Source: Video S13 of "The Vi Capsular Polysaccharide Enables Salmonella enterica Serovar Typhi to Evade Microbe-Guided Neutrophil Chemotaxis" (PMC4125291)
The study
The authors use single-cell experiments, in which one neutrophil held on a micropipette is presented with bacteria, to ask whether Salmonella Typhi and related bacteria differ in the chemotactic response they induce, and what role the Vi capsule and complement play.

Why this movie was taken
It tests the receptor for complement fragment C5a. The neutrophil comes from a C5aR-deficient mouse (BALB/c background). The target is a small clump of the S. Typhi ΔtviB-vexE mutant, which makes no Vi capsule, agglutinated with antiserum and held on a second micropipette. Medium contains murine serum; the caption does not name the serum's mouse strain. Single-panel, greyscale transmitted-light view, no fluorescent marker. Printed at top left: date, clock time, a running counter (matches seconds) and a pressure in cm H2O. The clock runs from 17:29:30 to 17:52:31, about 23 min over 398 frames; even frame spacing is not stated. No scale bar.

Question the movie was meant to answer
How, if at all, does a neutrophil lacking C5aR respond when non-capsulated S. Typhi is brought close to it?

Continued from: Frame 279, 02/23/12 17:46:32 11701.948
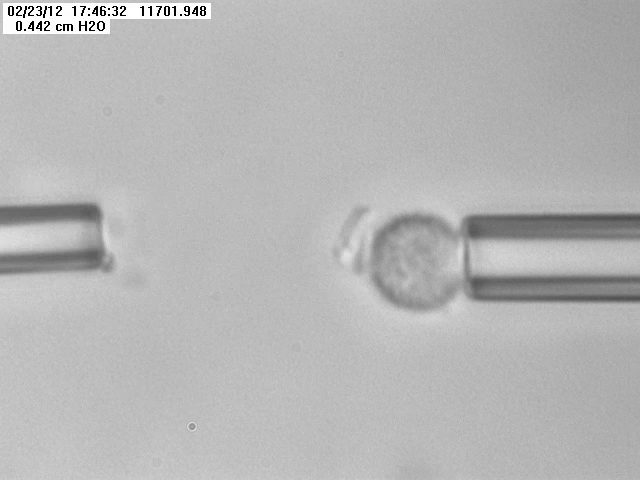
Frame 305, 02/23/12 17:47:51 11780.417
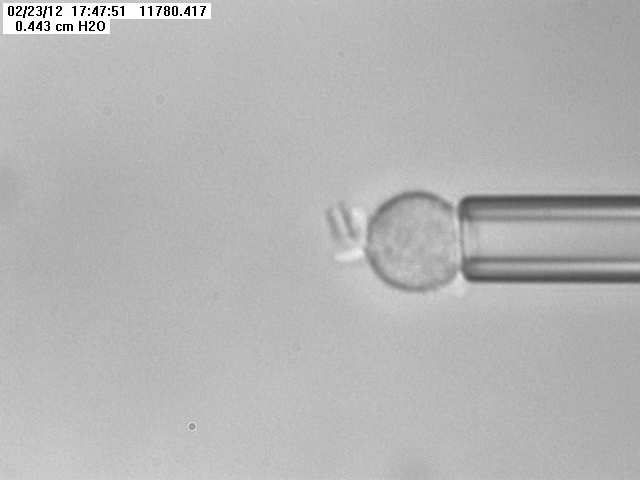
The neutrophil now appears to hold the bacteria by a small adhesive contact but has not begun to engulf them. Over 79 s the clump stays at its free front with no pipette supporting it, and follows when the holder carries the cell sideways by about a fifth of its diameter. That makes merely floating there less likely, although in the study's C3-deficient recording a released clump lingered beside the cell for over two minutes before coming away. The rods swing from lying along the membrane to projecting outward, with one reaching the cell edge, so the clump probably pivots on a narrow tether under Brownian motion or weak flow. Fcγ receptors or complement receptor 3 could provide this bond, but nonspecific adhesion is possible.

The cell stays round, with no pseudopod or cup. In human neutrophils, sustained contact usually starts phagocytosis within 1–3 minutes (PMC4466529), so a delay of this length is still ordinary, especially with so little membrane touching bacteria.

A shallow cap shows inside the holding pipette at a steady 0.44 cm H2O. It appears as soon as the holder comes back into focus at 17:46:38, so it was probably revealed rather than newly formed.

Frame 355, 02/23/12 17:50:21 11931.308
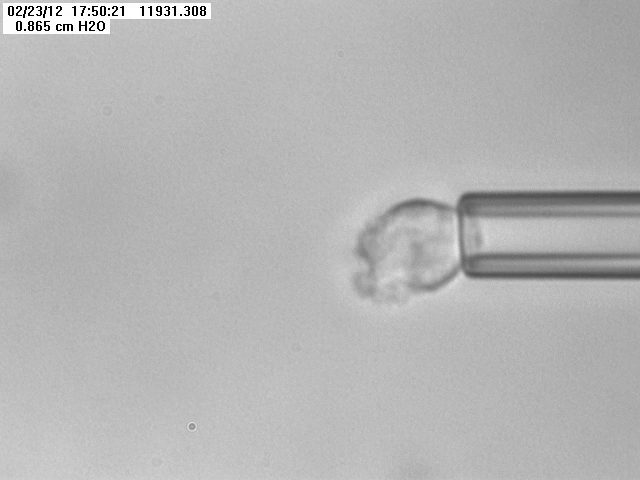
The neutrophil finally responds, and it does so by touch: it appears to be engulfing the bacteria. The body stays round while the clump hangs at its front, but from about 17:48:50 a pale fan begins to widen beside the lowest, touching rod. By 17:49:12 it is clearly a lobe pushed out by the cell. The cell outline opens at the contact by 17:49:24, and the irregular, lobed protrusion spreads around the clump by 17:49:57. As the lobe grows, the clump swings along the front by nearly half a cell diameter, so it is probably carried on the moving membrane. At 17:50:21 the rods are pulled close into a broad, ruffled front with a notch between lobes, and are hard to tell apart from the cell. Closure is not visible, so uptake may be incomplete.

Complement receptors that bind C3b or iC3b, and Fcγ receptors, probably drive this local actin assembly. In the study's C3-deficient recording an agglutinated clump touching the cell was not engulfed in about four minutes, which hints that C3 fragments matter. The start, about two and a half minutes after transfer, fits the 1–3 minutes usual after contact in human neutrophils (PMC4466529). Activity confined to the contact argues against general unresponsiveness, so the earlier silence at a distance points more firmly to missing C5a sensing.

Suction nearly doubles to 0.865 cm H2O only from 17:50:00, after engulfment begins, so it did not trigger it; the cap in the holder remains shallow.

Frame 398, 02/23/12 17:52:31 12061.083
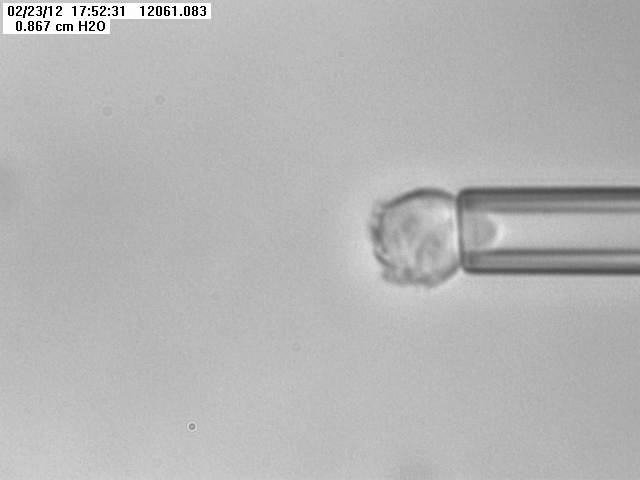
The neutrophil draws the bacteria in and rounds up again, so engulfment looks largely complete by the end of the movie. The notch between the lobes closes and the irregular front pulls back into the body, mostly by 17:51:28. No separate clump remains outside, though the free front stays finely jagged, from ruffling or from rods still at the surface. Vesicle-like internal texture cannot be resolved into phagosomes here. Actin-driven closure of the cup, followed by cortical contraction, probably causes this compaction.

The tongue in the holding pipette grows from a shallow cap to a rounded plug at a steady 0.87 cm H2O (85 Pa), most likely viscous creep under the stronger suction, which also accounts for part of the body's shortening.

Taken together, this C5aR-deficient cell stayed silent toward nearby bacteria for about 15 minutes yet could phagocytose on contact. In the study's companion recording, a wild-type BALB/c neutrophil pushed out protrusions toward the same kind of clump before contact, and formed new ones when the clump moved to either flank. That contrast supports a selective loss of sensing at a distance through missing C5aR, although one cell of each genotype cannot prove it.

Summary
Complement activation on non-capsulated bacteria should release C5a, which neutrophils normally follow through C5aR. Antibody and C3 fragments on the bacterial surface can instead be recognised by touch. This C5aR-deficient neutrophil was captured by 17:30:23, mainly by suction, and was facing the clump by 17:33:33. It stayed nearly round, with no directed pseudopod, as the clump was moved beside one flank (17:35:25–17:37:59), to the other flank (17:38:05–17:40:27), back to the front (17:40:36), and then to within roughly a tenth of a cell diameter (17:41:54 onward). Meanwhile its tongue in the holding pipette lengthened until 17:36:52, then shortened in steps to a shallow cap, which was out of view by 17:45:14 as the holder lost focus. At 17:46:32 the target pipette withdrew, leaving the clump at the cell, where it stayed and moved with it. After about two and a half minutes, an irregular protrusion grew from the contact and spread around the bacteria (clear by 17:49:12, broad by 17:50:21). By 17:52:31 the cell had drawn them in and largely rounded up, with a jagged front, so engulfment was probably nearly complete.

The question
The neutrophil showed no visible chemotactic response to nearby non-capsulated S. Typhi, yet it appeared to phagocytose the clump after contact. Silence at a distance shows at 17:35:19, 17:37:53, 17:40:27 and, at closest range, 17:45:14. The response by touch shows from 17:49:12 to 17:52:31. The study's wild-type BALB/c recording gives the contrast: that cell protruded toward a similar clump before contact, and again about 70 s and about 2 minutes after the clump was moved to each flank. Here the two flank positions lasted about 150 and 140 s without a protrusion. Together these support C5aR as the sensor. Late phagocytosis makes general unresponsiveness unlikely, though not a separate migration defect. C5a production is not shown, the clumps and holding pipettes differ, and each recording shows one cell. More cells of both genotypes with the same clump and serum, plus a direct C5a source, would settle the cause.

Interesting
1. The cell shortened its tongue at steady suction: by about a quarter at 0.513 cm H2O (17:36:52–17:37:23), then from just under half to about a quarter of a cell diameter at 0.44 cm H2O (17:39:54–17:40:48). Cortical tension may rise without visible polarity. Confidence is moderate for the shortening and low for its cause, since a leaking seal could do the same. Test: monitor the seal, with and without bacteria, and inhibit myosin II.

2. About two and a half minutes separated the clump's transfer from the first clear protrusion. That lies within the 1–3 minutes usual for human neutrophils (PMC4466529), so it does not suggest that missing C5aR slowed uptake. In the C3-deficient recording a touching clump was not engulfed, so C3 fragments may be the main contact signal despite the antiserum. Confidence is low, because that cell and its serum both lacked C3. Test: add back C3 to serum, and block complement receptors or Fcγ receptors separately.

3. Any other chemoattractants from the clump, such as formyl peptides, did not visibly polarise the cell, even at close range. Human neutrophils in this kind of assay also need serum to respond to bacteria at a distance, which argues against a large formyl-peptide role (PMC5445147). I am confident of the silence, not its cause. Test: offer formyl peptide or leukotriene B4 from a pipette, and measure what the clump releases.

